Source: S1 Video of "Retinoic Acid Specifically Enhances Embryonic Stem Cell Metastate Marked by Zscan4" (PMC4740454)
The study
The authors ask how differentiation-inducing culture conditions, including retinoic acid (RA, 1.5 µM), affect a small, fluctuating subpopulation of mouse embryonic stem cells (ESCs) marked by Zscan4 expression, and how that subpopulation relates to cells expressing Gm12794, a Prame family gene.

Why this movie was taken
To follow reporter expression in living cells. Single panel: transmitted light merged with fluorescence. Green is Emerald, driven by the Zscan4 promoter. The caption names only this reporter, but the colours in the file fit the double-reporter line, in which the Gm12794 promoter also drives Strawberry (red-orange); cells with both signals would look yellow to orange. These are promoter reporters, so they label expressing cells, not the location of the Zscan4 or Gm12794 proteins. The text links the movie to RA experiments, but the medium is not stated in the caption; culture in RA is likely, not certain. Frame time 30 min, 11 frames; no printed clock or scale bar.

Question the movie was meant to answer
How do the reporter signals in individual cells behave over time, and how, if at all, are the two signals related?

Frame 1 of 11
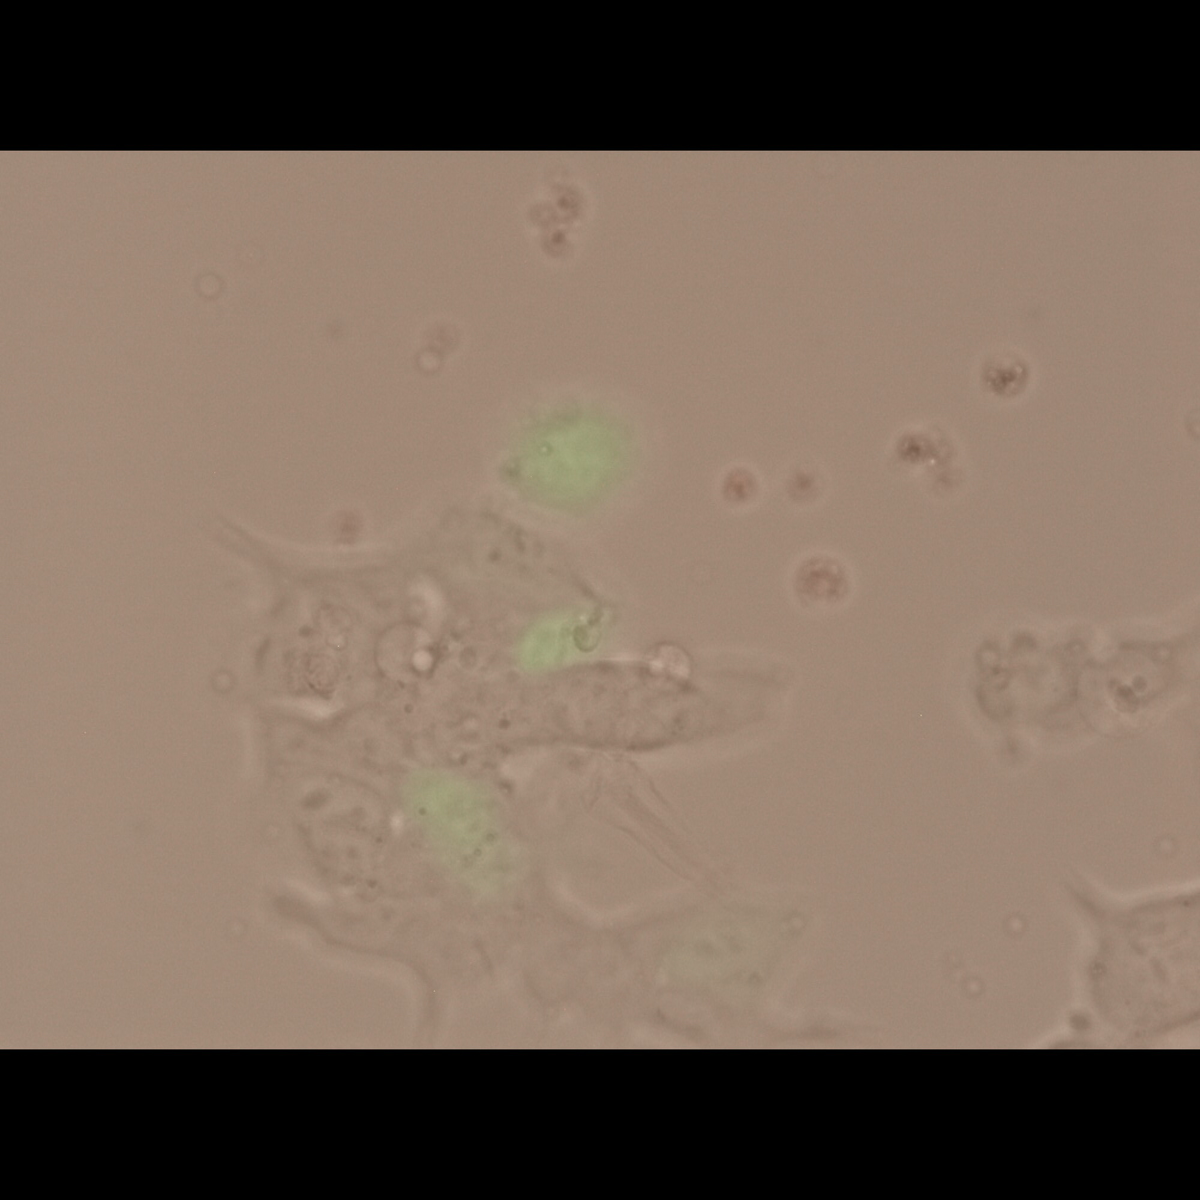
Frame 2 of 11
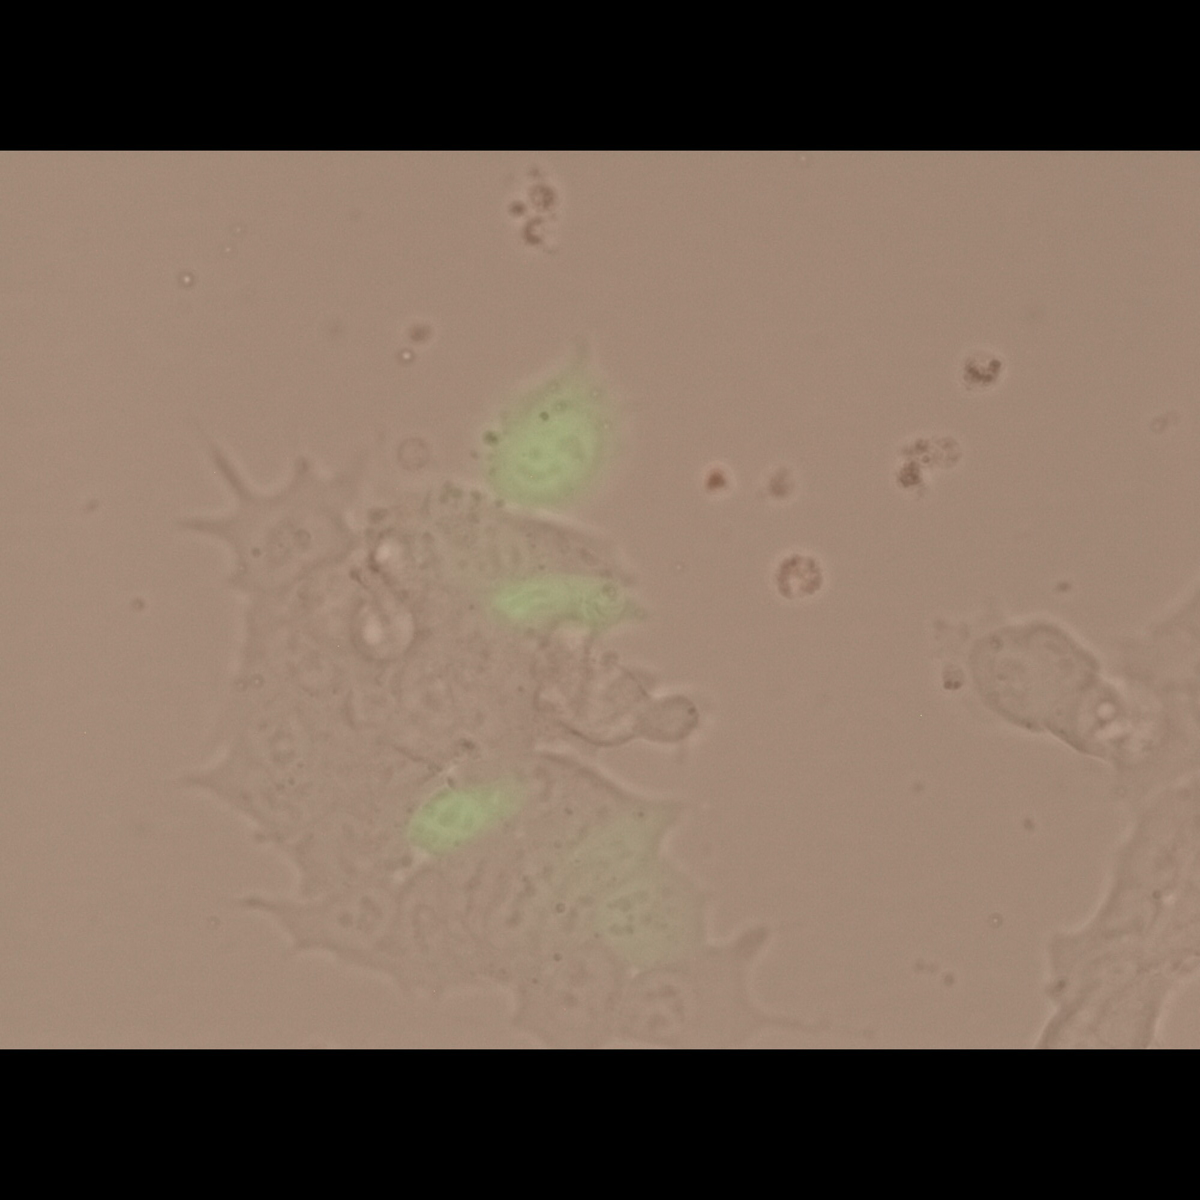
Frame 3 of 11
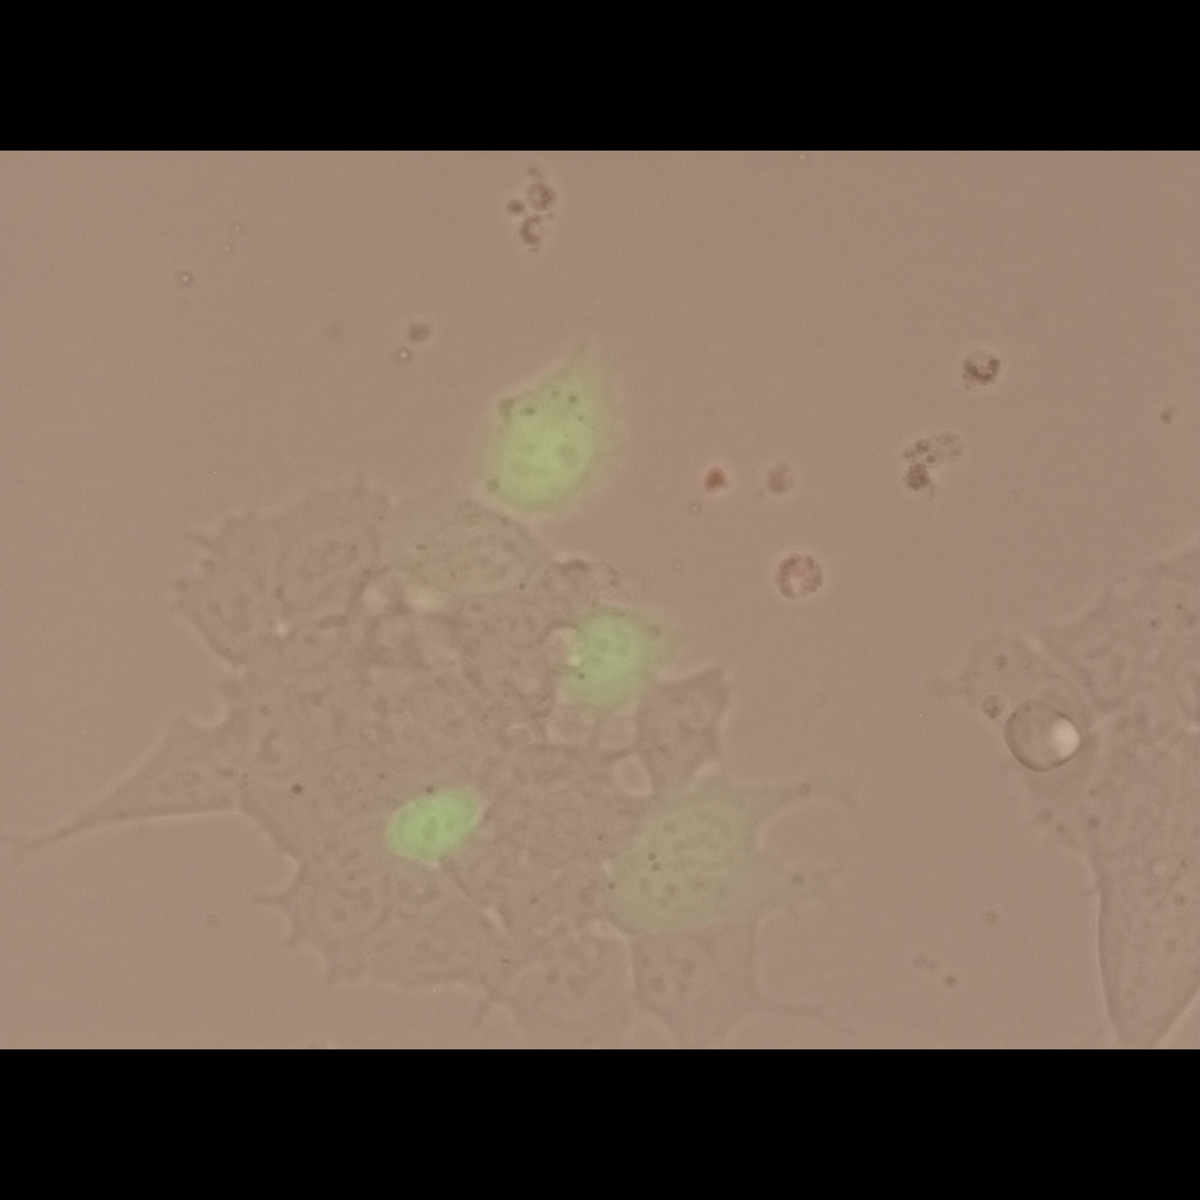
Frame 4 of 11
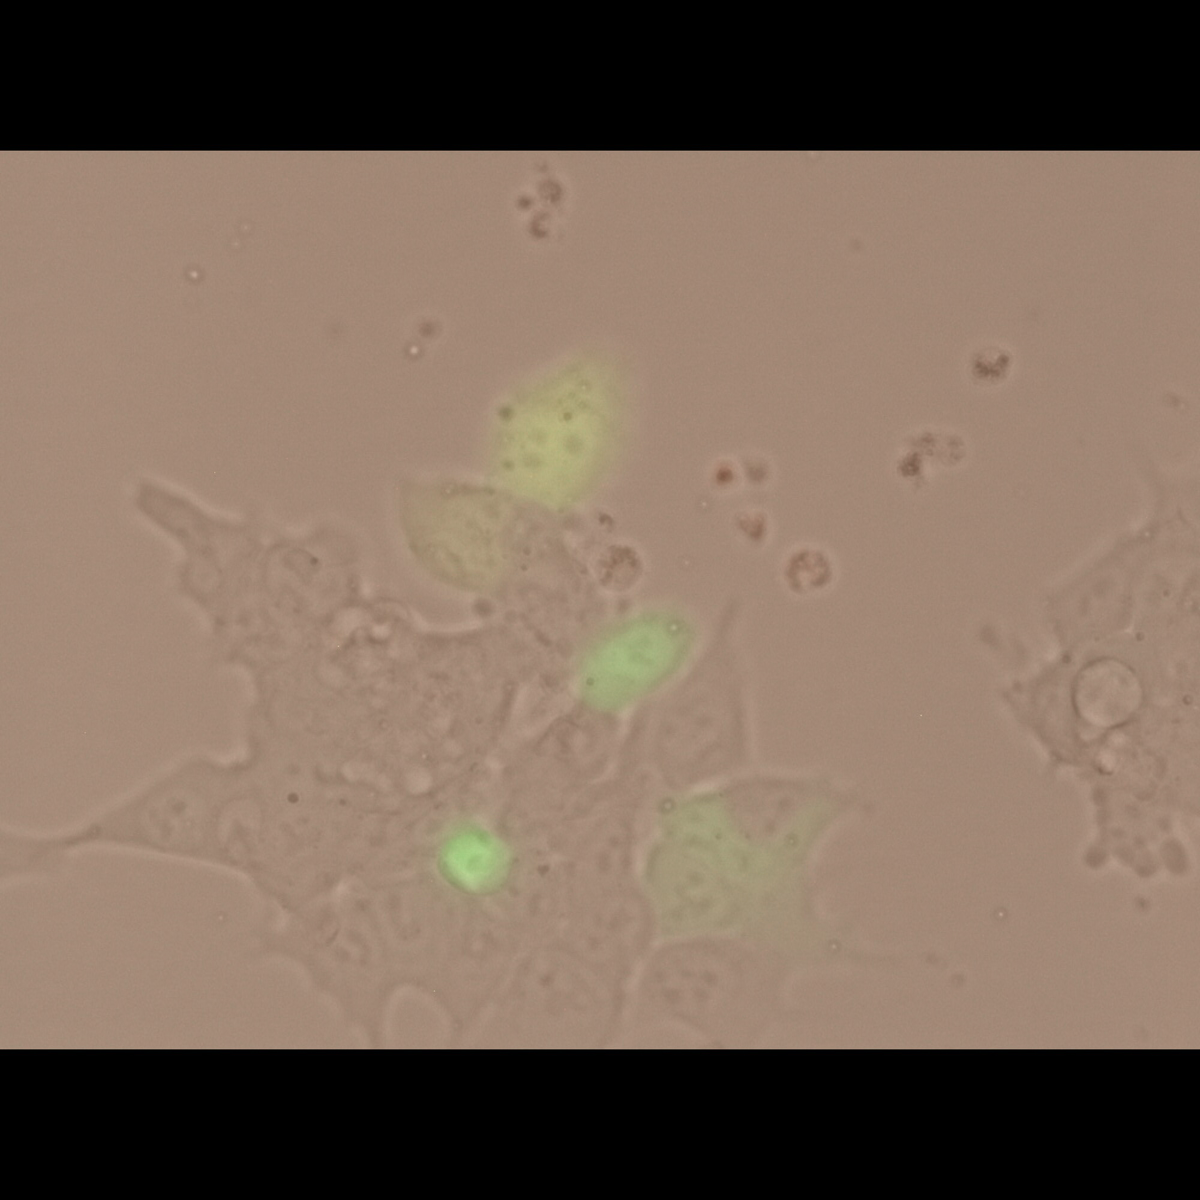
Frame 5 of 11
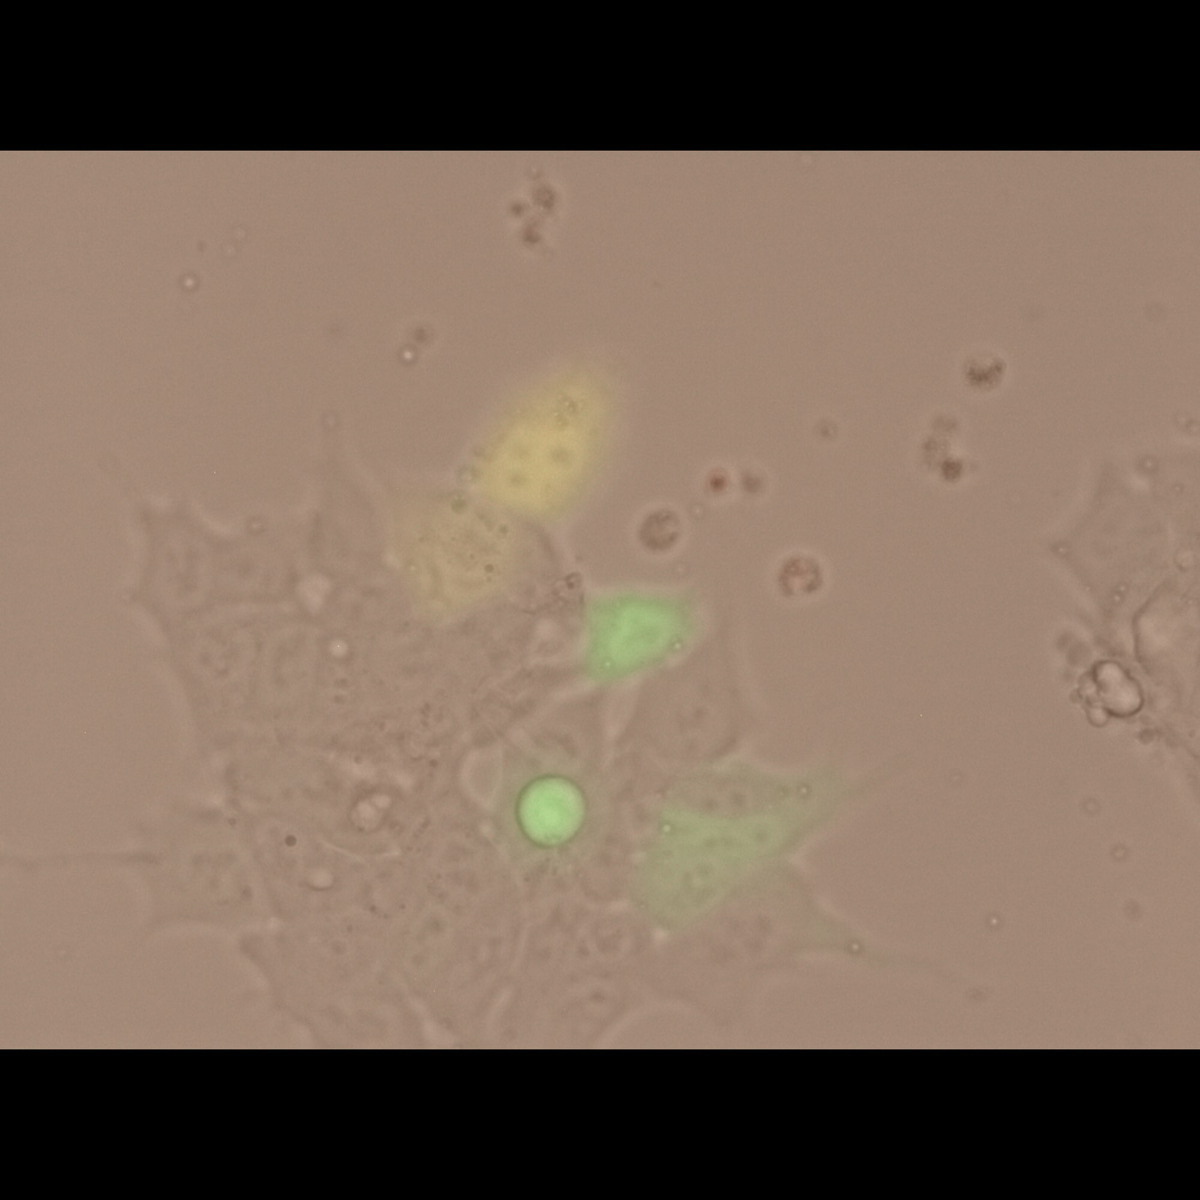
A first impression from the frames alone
Emerald comes first and Strawberry is added on top, suggesting an ordered Zscan4-then-Gm12794 promoter sequence. Seen: the top cell is Emerald-only in frames 1-2, has its first weak Strawberry in frame 3, and is Strawberry-dominated by frames 6-7 without an Emerald fall. The flat neighbour does the same from a weaker start. At the left edge, one of two cells was Emerald-only in frame 8 and both were mixed in frame 9. No Strawberry-first cell was clearly seen. Inference: Gm12794 promoter activity may be a late sub-stage inside the Zscan4 state rather than a random overlap. Caution: Strawberry's identity is inferred, and slower Strawberry maturation could create or exaggerate the order.

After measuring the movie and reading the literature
Green Zscan4 reporter appears before red Gm12794 reporter
In this film of mouse stem cells the green Zscan4 reporter is seen before the red Gm12794 reporter, as the authors themselves report, but this rests on one clear cell, a neighbour that turns red in step with it and one unresolved pair, and slow red-protein maturation could explain part of the delay.

Some embryonic stem cells briefly switch on genes of the two-cell embryo, including Zscan4 and, in a subset, Gm12794. The first reader saw the Zscan4 reporter (green) before the Gm12794 reporter (red) and proposed that Gm12794 is a late step inside the Zscan4 state.

What would settle promoter order, a dye swap or cells tracked from before green onset, cannot be done here: there is one movie, and its clearest cell is green from the first frame.

The visible order is real but small in number. Four cells turn red. One, the top cell, is clearly green first: red is absent in frames 1 and 2, above noise in frame 3 and at 78 units by frame 7, while green goes from 21 to 33 and never falls. The flat neighbour is green first by only one or two frames. The left pair is green when first visible, but its two cells cannot be matched between frames 8 and 9. None of the four is red first; red-only pixels are a dark speck or the rims of bright cells. A green cell that stays without red for five hours rules out bleed-through and shows that the second reporter does not follow automatically.

Slow red maturation remains open. In yeast, red proteins take about 30 to 130 minutes, against 7 for a fast green one. The start of red in the top cell falls anywhere from frame 1.5 to 3.4 depending on the curve assumed. The paper's flow data also contain red-only cells, about 13% of red cells by my arithmetic.

The flat cell is a poor second case. Its red/green ratio follows the top cell's in frames 4 to 7 (0.55, 1.01, 1.59, 2.21 against 0.51, 1.03, 1.66, 2.35) although it is dimmer, and halo spill is too weak to explain this. Ratios part in frames 8 and 9, when red is clipped. Sisters in synchrony or joined by a bridge are known in these cells, but the pair's birth is not filmed, and the left pair shows no such match. So the movie holds about two independent events.

The source paper reports the finding outright: the Gm12794-positive state derived from the Zscan4-positive population, citing this video. Fig 5C shows the same cells in separate channels, and Fig 6 draws the order. Figs 1 and 4 add association, not timing. Earlier in situ work had placed Gm12794 in a fraction of Zscan4 cells.

Verdict: a published observation, confirmed for what is seen; promoter order is undecided.

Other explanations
1) Maturation or detection delay as the main cause of the lag: about 40%. For: mCherry about 52 min and tdTomato 93 min against sfGFP 7 min, in yeast (mStrawberry and Emerald not found in that table); curved red rise; short flat-cell lead. Against: top-cell green changes little while red rises 78 units, so simultaneous onset would need green already near plateau. 
2) Random overlap of independent promoters: about 10%. For: 0 of 4 red-first is weak evidence, since the other visibly coloured cells are all green. Against: flow dual 10% against about 4% expected from 35% and 11.5% (my arithmetic). 
3) Bleed-through, rescaling or saturation: under 3%. Against: green-only control, steady background, separate channels in Fig 5C. Saturation does limit frames 7-11. 
4) Flat cell linked to top cell rather than a second independent event: about 75%. Synchronous sisters about 45%, shared cytoplasm (bridge or fusion) about 30%, unrelated cells alike about 25%. One pair only; birth not filmed; no transfer test possible. Against sharing: flat stays much dimmer early (5.6 against 28.5 at frame 3), though thickness could explain this.

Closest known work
NEAREST: PMC4740454 (opened, source): same cells, same order claimed. Left as new: only the quantification, the maturation and sample-size caution, and one pair with matched ratios. 
PMC3879232 (opened): double in situ, Gm12794 in a small fraction of Zscan4 cells; same nesting, fixed cells, no order. 
PMC5055476 (opened at passages): pseudotime shows MERVL first and then waves in the MERVL/Zscan4 network; staged activation is known, no Gm12794 passage found, not live. 
PMC6979039, PMC9601988 (opened at passages): retinoids, Zscan4 and Gm12794/Prame; no live order seen. 
PMC8938947 (opened at passages): slow red maturation in yeast. 
PMC6418128 (opened at passages): mouse ESC sisters transcribe in synchrony. PMC7594744 (opened at passages): sisters stay bridged and exchange cytoplasmic GFP. Both cover the pair behaviour in kind.

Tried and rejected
Bleed-through: the pooled slope fit was contaminated by red cells (intercept 3), so per-cell values are used. Halo from top into flat cell: mirror point on the empty side has R-B up to 1.0 against flat red 1.4 at frame 3 and 6.3-55 in frames 4-7; so frame 3 red in the flat cell is not secure, frames 4-7 are. My draft said no red-only pixels before frame 8; wrong, they exist but are a dark speck and cell rims. Integrated intensities: frame 2 flat mask includes the middle cell and is unused; integrated red/green for top and flat is 0.96/0.92 at frame 5, 1.57/1.48 at 6, 2.20/2.04 at 7, so the match is within about 8%, not exact. Onset fits on seven points are not identifiable. No search found another report of Zscan4-then-Gm12794 order.

